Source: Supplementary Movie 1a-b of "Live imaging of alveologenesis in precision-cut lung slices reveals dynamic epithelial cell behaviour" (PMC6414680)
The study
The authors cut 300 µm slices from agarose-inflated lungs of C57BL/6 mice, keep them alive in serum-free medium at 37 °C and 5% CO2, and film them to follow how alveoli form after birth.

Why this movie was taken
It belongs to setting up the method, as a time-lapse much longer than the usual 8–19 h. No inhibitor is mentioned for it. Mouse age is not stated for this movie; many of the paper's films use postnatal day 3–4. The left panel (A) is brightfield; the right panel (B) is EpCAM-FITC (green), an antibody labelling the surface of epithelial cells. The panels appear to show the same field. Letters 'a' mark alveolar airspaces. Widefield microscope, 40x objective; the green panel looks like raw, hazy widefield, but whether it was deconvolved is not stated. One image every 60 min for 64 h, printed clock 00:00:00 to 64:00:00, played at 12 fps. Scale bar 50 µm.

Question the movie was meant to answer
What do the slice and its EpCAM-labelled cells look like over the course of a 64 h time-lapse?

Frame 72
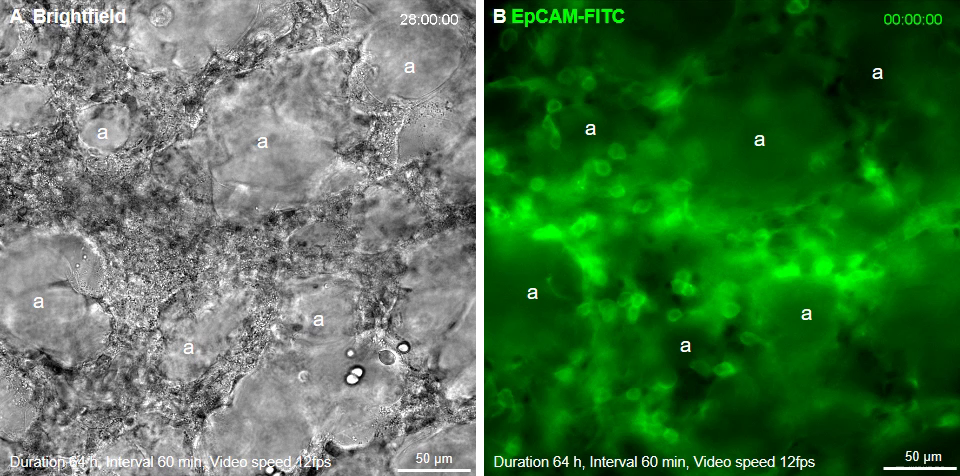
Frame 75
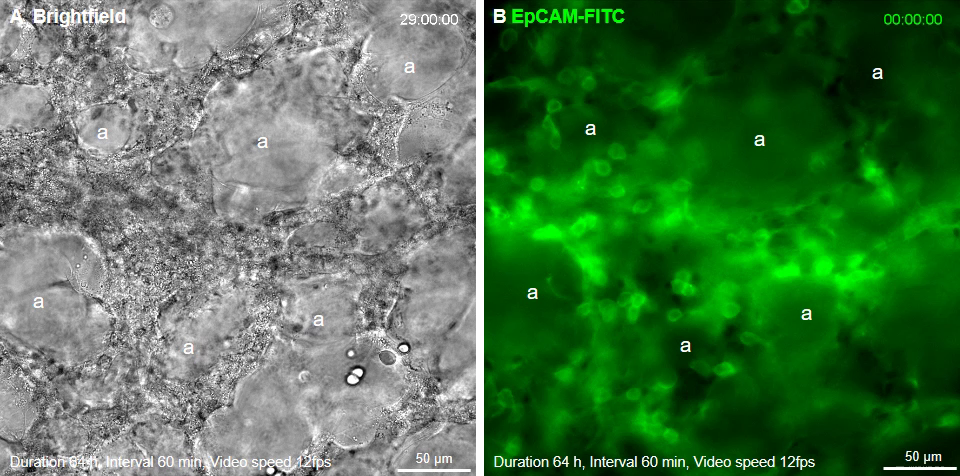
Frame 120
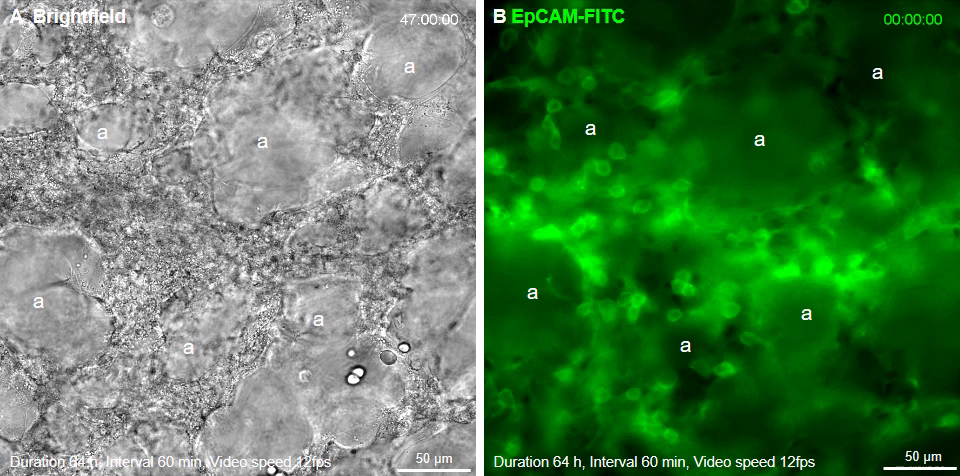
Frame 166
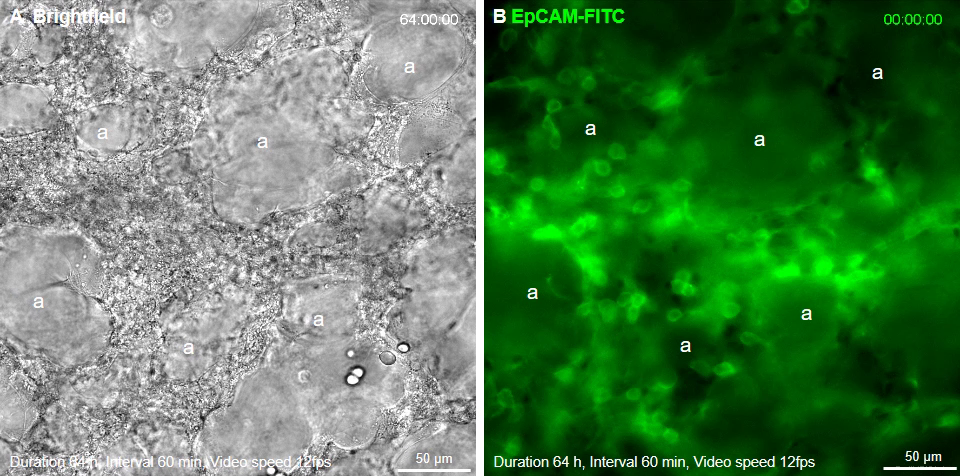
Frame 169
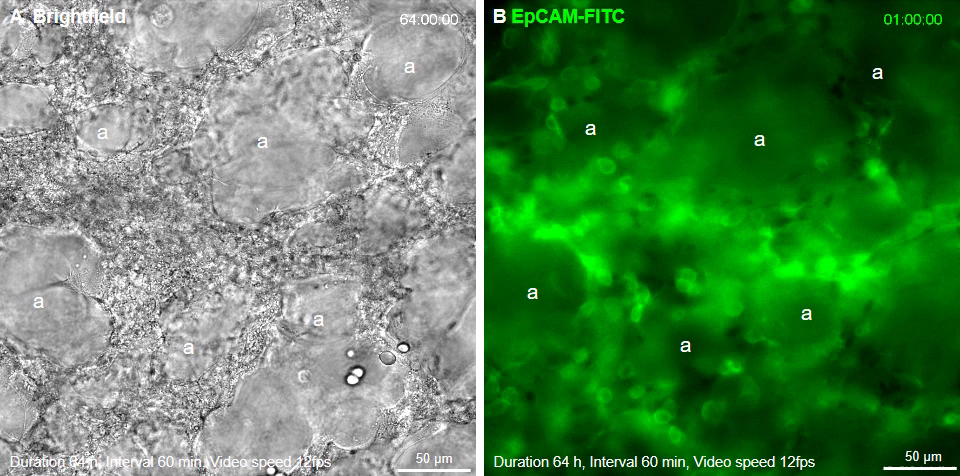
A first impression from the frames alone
Near-synchronous, permanent arrest of the whole tissue at about 27-31 h, after a day of steady remodelling. Seen: brightfield wall texture is replaced hour by hour until about 26 h. The walls then lose their dark patches, become uniformly beaded and stay fixed to 64 h. EpCAM detail turns hazy and fixed in the same clock hours. Refractile droplets keep their outlines, so focus is a poor main explanation. Inference: most cells stop moving within a few hours, probably through lethal injury or energy collapse. Cells failing independently should stop at scattered times, so the synchrony suggests a shared trigger, such as exhausted medium, gas or temperature failure or accumulated light dose, or a signal passed between cells. If this is general, it limits how late in such a culture cell behaviour can be interpreted.

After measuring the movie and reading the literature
Cultured lung slice stops moving within hours
In one 64-hour film of a newborn mouse lung slice, the tissue keeps changing for about 27 hours and then nearly stops across the whole field within about three hours, which fits the loss of viability the authors already reported but placed a few hours earlier.

What cannot be tested comes first: this is one field of one slice, with no viability dye, no z-stack and no chamber record for the critical hours. Death at that hour, and its cause, are inferred.

What is seen is clear. The fine brightfield pattern of the walls changes by a steady amount each hour until 26 h (correlation 0.81-0.87), is overturned at 27-30 h (minimum 0.63) and hardly changes from hour to hour after 31 h (0.95, then 0.98-1.00). In 42 of 42 brightfield tiles the lowest correlation in the 21-34 h window falls at 27-29 h. The EpCAM panel changes in the same hours, but by less and with more scattered timing. After arrest the picture still drifts slowly: its match to 35 h falls to about 0.87 in brightfield and 0.73 in EpCAM by 64 h. "Arrest" therefore means loss of hour-scale movement.

Focus is a poor main explanation: droplet edges stay sharp and wall texture survives, although one small reference patch was inconclusive. About 100 dark bodies, dark in both panels, fall to about 20 between 28 and 31 h. I think they are mostly red cells bursting, but they were re-detected each hour rather than followed, and no marker identifies them. Fluorescence then rises in tissue and airspace alike, for reasons not shown.

The source paper already gives the outcome: tissue not viable after about 21-24 h, citing this movie, and MTT about 0.06 after 64 h time-lapse against about 0.95 in normal culture, n=3. What is left is timing: in this field change goes on undiminished to 26 h and then nearly stops in about three hours. Two of two shorter brightfield films keep changing to 16-18 h by the same measure; none is long enough to repeat the event.

The trigger is open. By 28 h the slice had received about 28 stacks, fewer than the 57-65 in 14-16 h films whose labelled cells persist. That leans towards elapsed time in the chamber, but exposure per stack is unknown, and an abstract I did not open in full says intensity can matter more than dose. Other slices have been imaged for 48-72 h, so death near 28 h is not inherent. A travelling death front could hide between hourly frames; only one of three measures hinted at one.

The finding is real but mostly a known culture limit. A temperature and CO2 log, an unlit sister slice in the chamber and minute-scale frames at 26-31 h would settle it.

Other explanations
1. Accumulated light damage, about 30%. For: 450-490 nm excitation; PMC11949025 says bleaching and phototoxicity limited earlier slice films to under 20 h; rising fluorescence after arrest. Against: fewer stacks than in shorter films, if exposures were alike.
2. Self-propagating death such as a ferroptotic wave, about 8%. For: a front at 5.5 um/min would cross this roughly 326 um field in about 1 h, so hourly frames could hide it; brightfield gradient R2 0.13, p 0.02, about 4 um/min. Against: neighbouring tiles are not independent, and the EpCAM (p 0.17) and dark-body (p 0.55) measures show no significant gradient: 1 of 3.
3. Focus or z change as the main cause, about 5%. For: EpCAM haze and lower contrast. Against: droplet edges steady, brightfield texture kept, and refocusing would not remove movement for 33 h. Not excluded directly, because no z-stack is available.
4. Display rescaling or bleaching as the whole cause, under 2%. It may shape EpCAM brightness, but linear rescaling does not alter correlation.
5. Dark bodies: packed red cells that lyse (about 55%), living cells excluding free fluorescence that leak (about 30%), or other. Dark in both panels and about 5-7 um median diameter favours red cells; no marker tests it.

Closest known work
Nearest: PMC6414680 (source, opened). Same slice; reports loss of viability after 21-24 h and an endpoint MTT. Left as new: only that in this one field change continues at an unreduced rate to 26 h and then nearly stops over 27-31 h, with dark-body loss.
PMC11949025 (opened): postnatal lung slices imaged 48-72 h by oblique-plane microscopy with asynchronous cell behaviour; death near 28 h is not inherent to slices. Different microscope and medium (DMEM/F-12).
PMC11639682 (opened): ferroptosis spreads through cultured cells at about 5.5 um/min and can be started by blue light; there the front and inhibitors were tested, here neither.
PMC12407279 (opened): rising autofluorescence as a light-damage readout, but with near-infrared pulses on chicken breast.
PMC6838147 (opened): slice viability to 96 h better at 20% than at 80% oxygen; no live imaging.
PMC8718804 (not opened, abstract only): blue light alters cell motility, more by intensity than by dose, which weakens a stack-counting argument.

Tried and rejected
Focus loss: droplet edges steady, though the small reference patch was inconclusive. Video artefact: held frames identified, one frame per hour used, no splice seen. Travelling wave: 1 of 3 timing measures nominally significant, low R2, spatial autocorrelation not modelled. Vanishing dark bodies as antibody entering cells: weakened because slices were washed three times and the bodies are dark in brightfield. Global brightfield/EpCAM darkness correlation was weak (0.16 before, 0.02 after), so local contrast with shifted controls was used. A first script failed on a library argument and was rerun. Repeat in other movies: none is long enough.

